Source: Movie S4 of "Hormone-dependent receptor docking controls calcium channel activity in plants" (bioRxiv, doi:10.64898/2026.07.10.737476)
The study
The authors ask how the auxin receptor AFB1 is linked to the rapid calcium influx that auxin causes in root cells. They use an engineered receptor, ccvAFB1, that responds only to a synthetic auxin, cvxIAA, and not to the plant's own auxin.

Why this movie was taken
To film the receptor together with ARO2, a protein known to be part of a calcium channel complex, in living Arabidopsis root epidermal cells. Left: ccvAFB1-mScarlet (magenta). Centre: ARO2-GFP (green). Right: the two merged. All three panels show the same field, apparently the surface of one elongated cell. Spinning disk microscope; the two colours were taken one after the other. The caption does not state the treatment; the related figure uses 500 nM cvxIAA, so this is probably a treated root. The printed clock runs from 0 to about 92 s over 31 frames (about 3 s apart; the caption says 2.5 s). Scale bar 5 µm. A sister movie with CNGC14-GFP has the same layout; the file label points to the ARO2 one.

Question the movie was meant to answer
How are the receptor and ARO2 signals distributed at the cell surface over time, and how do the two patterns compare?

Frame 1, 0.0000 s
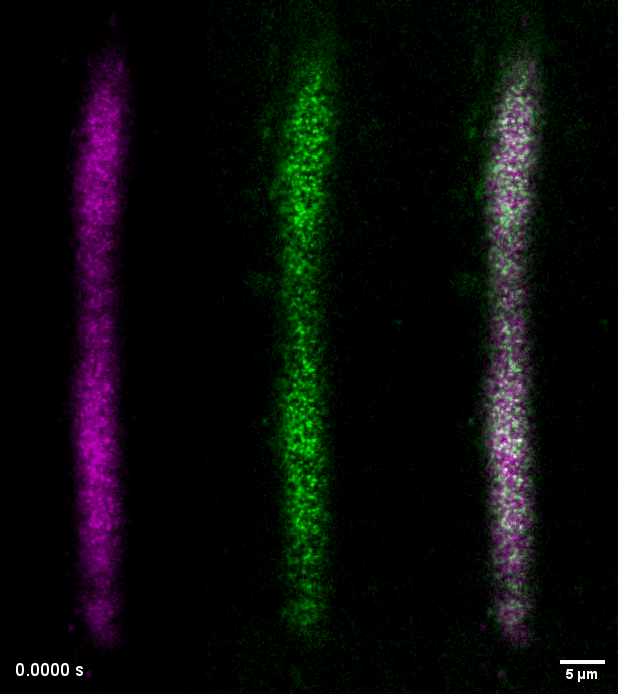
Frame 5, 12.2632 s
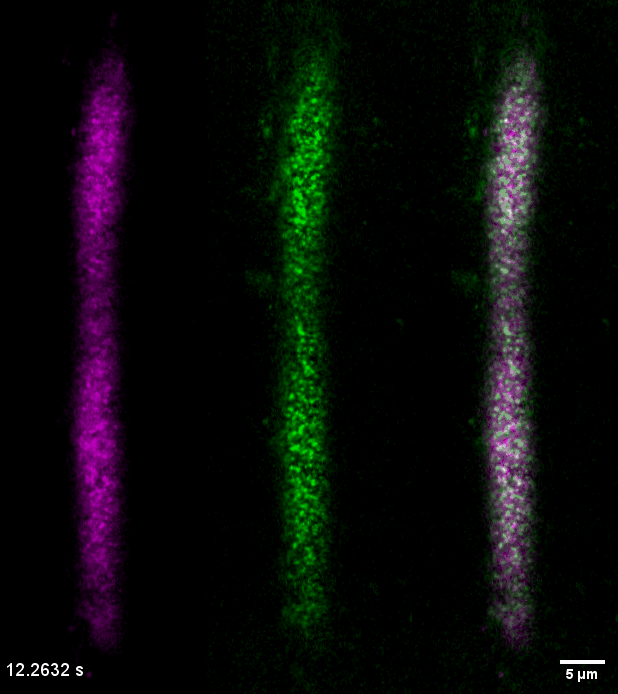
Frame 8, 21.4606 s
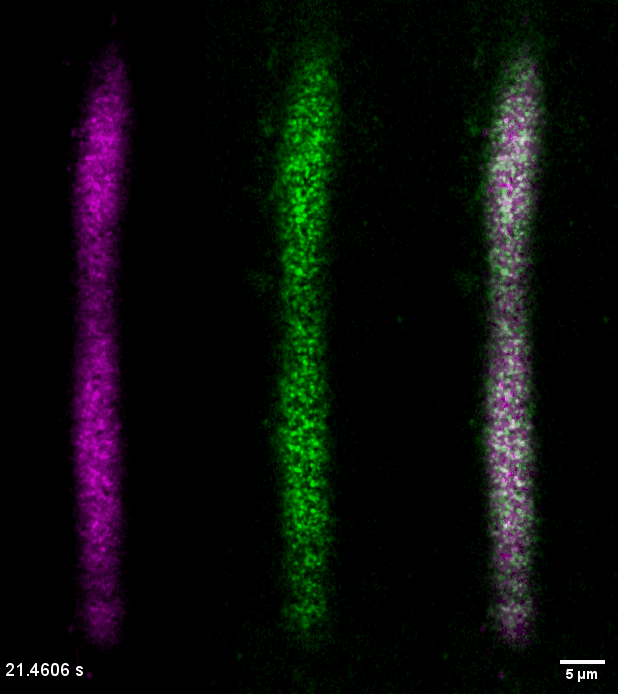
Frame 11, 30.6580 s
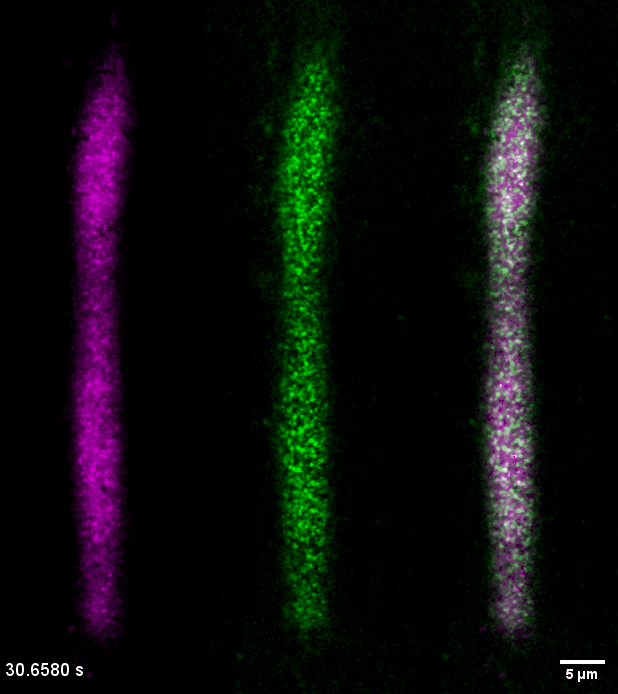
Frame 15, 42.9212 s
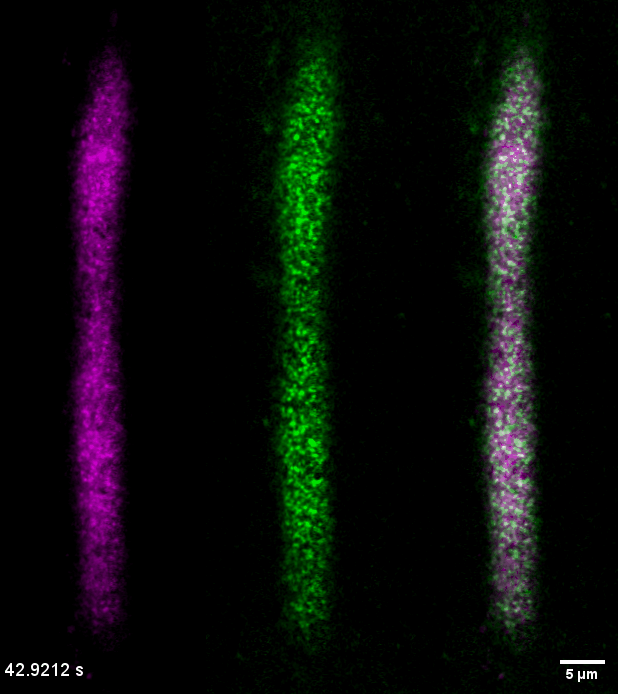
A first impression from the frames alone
A standing receptor-ARO2 match within a changing ARO2 pattern. Frames and earlier measurements: the fine patterns match from the first frame at about the same strength throughout (correlation near 0.4, lost on displacement), although much of the ARO2 texture changes between 3 s frames. What is not yet known is whether the match comes from the moving part or only from a static part. Inference: if receptor follows the changing ARO2 puncta, the two travel or exchange together. If only fixed sites carry the match, a static scaffold, membrane relief or even a fixed camera or illumination pattern could produce it.

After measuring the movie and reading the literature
Auxin receptor partly follows ARO2 spots as they change
In the one root cell filmed, the auxin receptor and its channel partner ARO2 share more than a fixed pattern: at about 70% of sites where ARO2 brightens or fades the receptor signal changes the same way within a few 3-second frames, although some of this could be shared cytoplasm or light leaking between the colour channels.

What is missing comes first. There is no mock movie, no free-mScarlet control and no simultaneous imaging, and one negative control failed: in the CNGC14 movie, three of three cell interiors also show a receptor-green match that changes with time (0.12-0.26). The conclusion is therefore limited to one ARO2 cell and four CNGC14 cell surfaces.

The question was whether the receptor-ARO2 match belongs to a fixed pattern or follows ARO2 as it changes. The match is 0.37-0.47 in all 31 frames and is lost on displacement, while ARO2's own pattern is partly replaced: its self-correlation falls from 0.77 to 0.25 over twenty frames.

With each channel's time average subtracted, the match is still 0.28, present in ten of ten blocks, and 0.27 after registration. A simulated fixed pattern with the measured drift gives 0.015, and local focus flicker of 50% gives 0.14. Events agree: the receptor changes in the same direction at 444 of 628 ARO2 appearances and losses (71%), and ARO2 at 591 of 840 receptor events (70%); displaced sites give 47-50%. About 30% do not follow. On four CNGC14 surfaces the counts are weaker, 731 of 1151 (64%), with mean-subtracted matches of 0.17-0.26.

Thus a static-only origin is excluded as the sole cause. The cause of the moving part is not shown by the movie. Interior structure fades within five frames (0.03-0.07) whereas a surface keeps 0.23, so I infer that shared cytoplasm or colour leakage supplies under a third. The receptor-on-ARO2 slope scales with the brightness ratio to the power 0.48 (0.32-0.67), between pure bleed-through (0) and pure binding (1). The mock still, bright ARO2 grain with smooth receptor, argues against bleed-through and relief, but by eye. The frame-to-frame difference match is only 0.06, so the evidence concerns changes lasting several frames.

The noise-corrected match rises from 0.56 to 0.78 with lag. Simulations without any lifetime preference rise too, so I claim none. The small lag offset is at least partly exposure order.

The paper already reports cvxIAA-dependent colocalisation and shows a kymograph. Its genetics, FRET and pull-downs point to CNGC14 rather than ARO as the docking site, so ARO2 most likely marks the complex. What is added is a measurement of shared turnover, expected from the authors' model. Two-camera imaging, photobleaching recovery and a mock movie would decide between travel, exchange and leakage.

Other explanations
Static scaffold, membrane relief, camera or illumination pattern alone: predicts no match after mean subtraction; simulation gives 0.015, data 0.27. The pattern moves with the cell. Under 5% as sole cause. A persistent shared part also exists (time means 0.66; early with late half only 0.27-0.31).

Shared cytoplasm close to the membrane, or mScarlet light in the green channel: for it, 3 of 3 cell interiors in the CNGC14 movie show a moving match of 0.12-0.26. Against, interiors fade to 0.03-0.07 by 5 frames while a surface keeps 0.23, and the green slope on magenta is 0.16-0.21 there against 0.89 at the surface. Likely contributes; about 10% as main cause.

GFP bleed-through into mScarlet: the slope of receptor on ARO2 scales with the receptor/ARO2 brightness ratio to the power 0.48 (95% 0.32-0.67), where pure bleed-through predicts 0 and pure proportional binding 1. So pure bleed-through is disfavoured but a mixture is allowed. The mock still shows bright ARO2 grain and a smooth receptor, by eye and at unknown scaling; excitation and emission bands are separate. About 10%.

Joint local focus change: needs more than 50% local flicker to reach 0.27 (0.14 at 50%); whole-cell fine contrast varies about 10%. About 5%.

Receptor delay behind ARO2: not supported. Offset partly exposure order; mixed sign in the CNGC14 movie.

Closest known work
Nearest: the source preprint itself (opened): same proteins and foci, kymograph of co-persisting tracks. Left as new: only the measurement that the match survives removal of the fixed pattern, with event counts.

PMC7410848 (opened, passages): auxin-induced TMK1 nanoclusters partly colocalise with flotillin1, tested by 90° rotation. Same kind of result, different receptor and cells; no lag or event analysis in the passages read.

PMC5383397 (opened, passages): FLS2 and BRI1 clusters with kymographs, some appearing or disappearing suddenly; compares two largely separate receptor populations.

PMC10414970 (opened, passages): native-promoter AFB1-mCitrine and CNGC14-GFP, tissue-level localisation in the passages read.

PMC12019552 (search listing only): ROP6 nanodomains. The ARO-CNGC preprint cited by the source was not found.

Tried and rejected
Static-only match, drift and camera pattern: rejected. Local focus flicker: insufficient up to 50%. Frame-to-frame difference match: only 0.06 at one frame, so synchrony at 3 s is not shown directly. Receptor lag behind ARO2: confounded by exposure order; CNGC14 drift clock too noisy. Bleed-through by brightness: exponent 0.48, intermediate, so not excluded as a minor part; local-brightness slopes (0.12 to 0.26) are affected by clipping. Cell interior as a negative control: it failed, giving 0.12-0.26 (a first region including wall gave 0.19). Lifetime preference from the rise with lag: withdrawn as evidence because simulations without it rise too. Mock figure could not be measured by script.

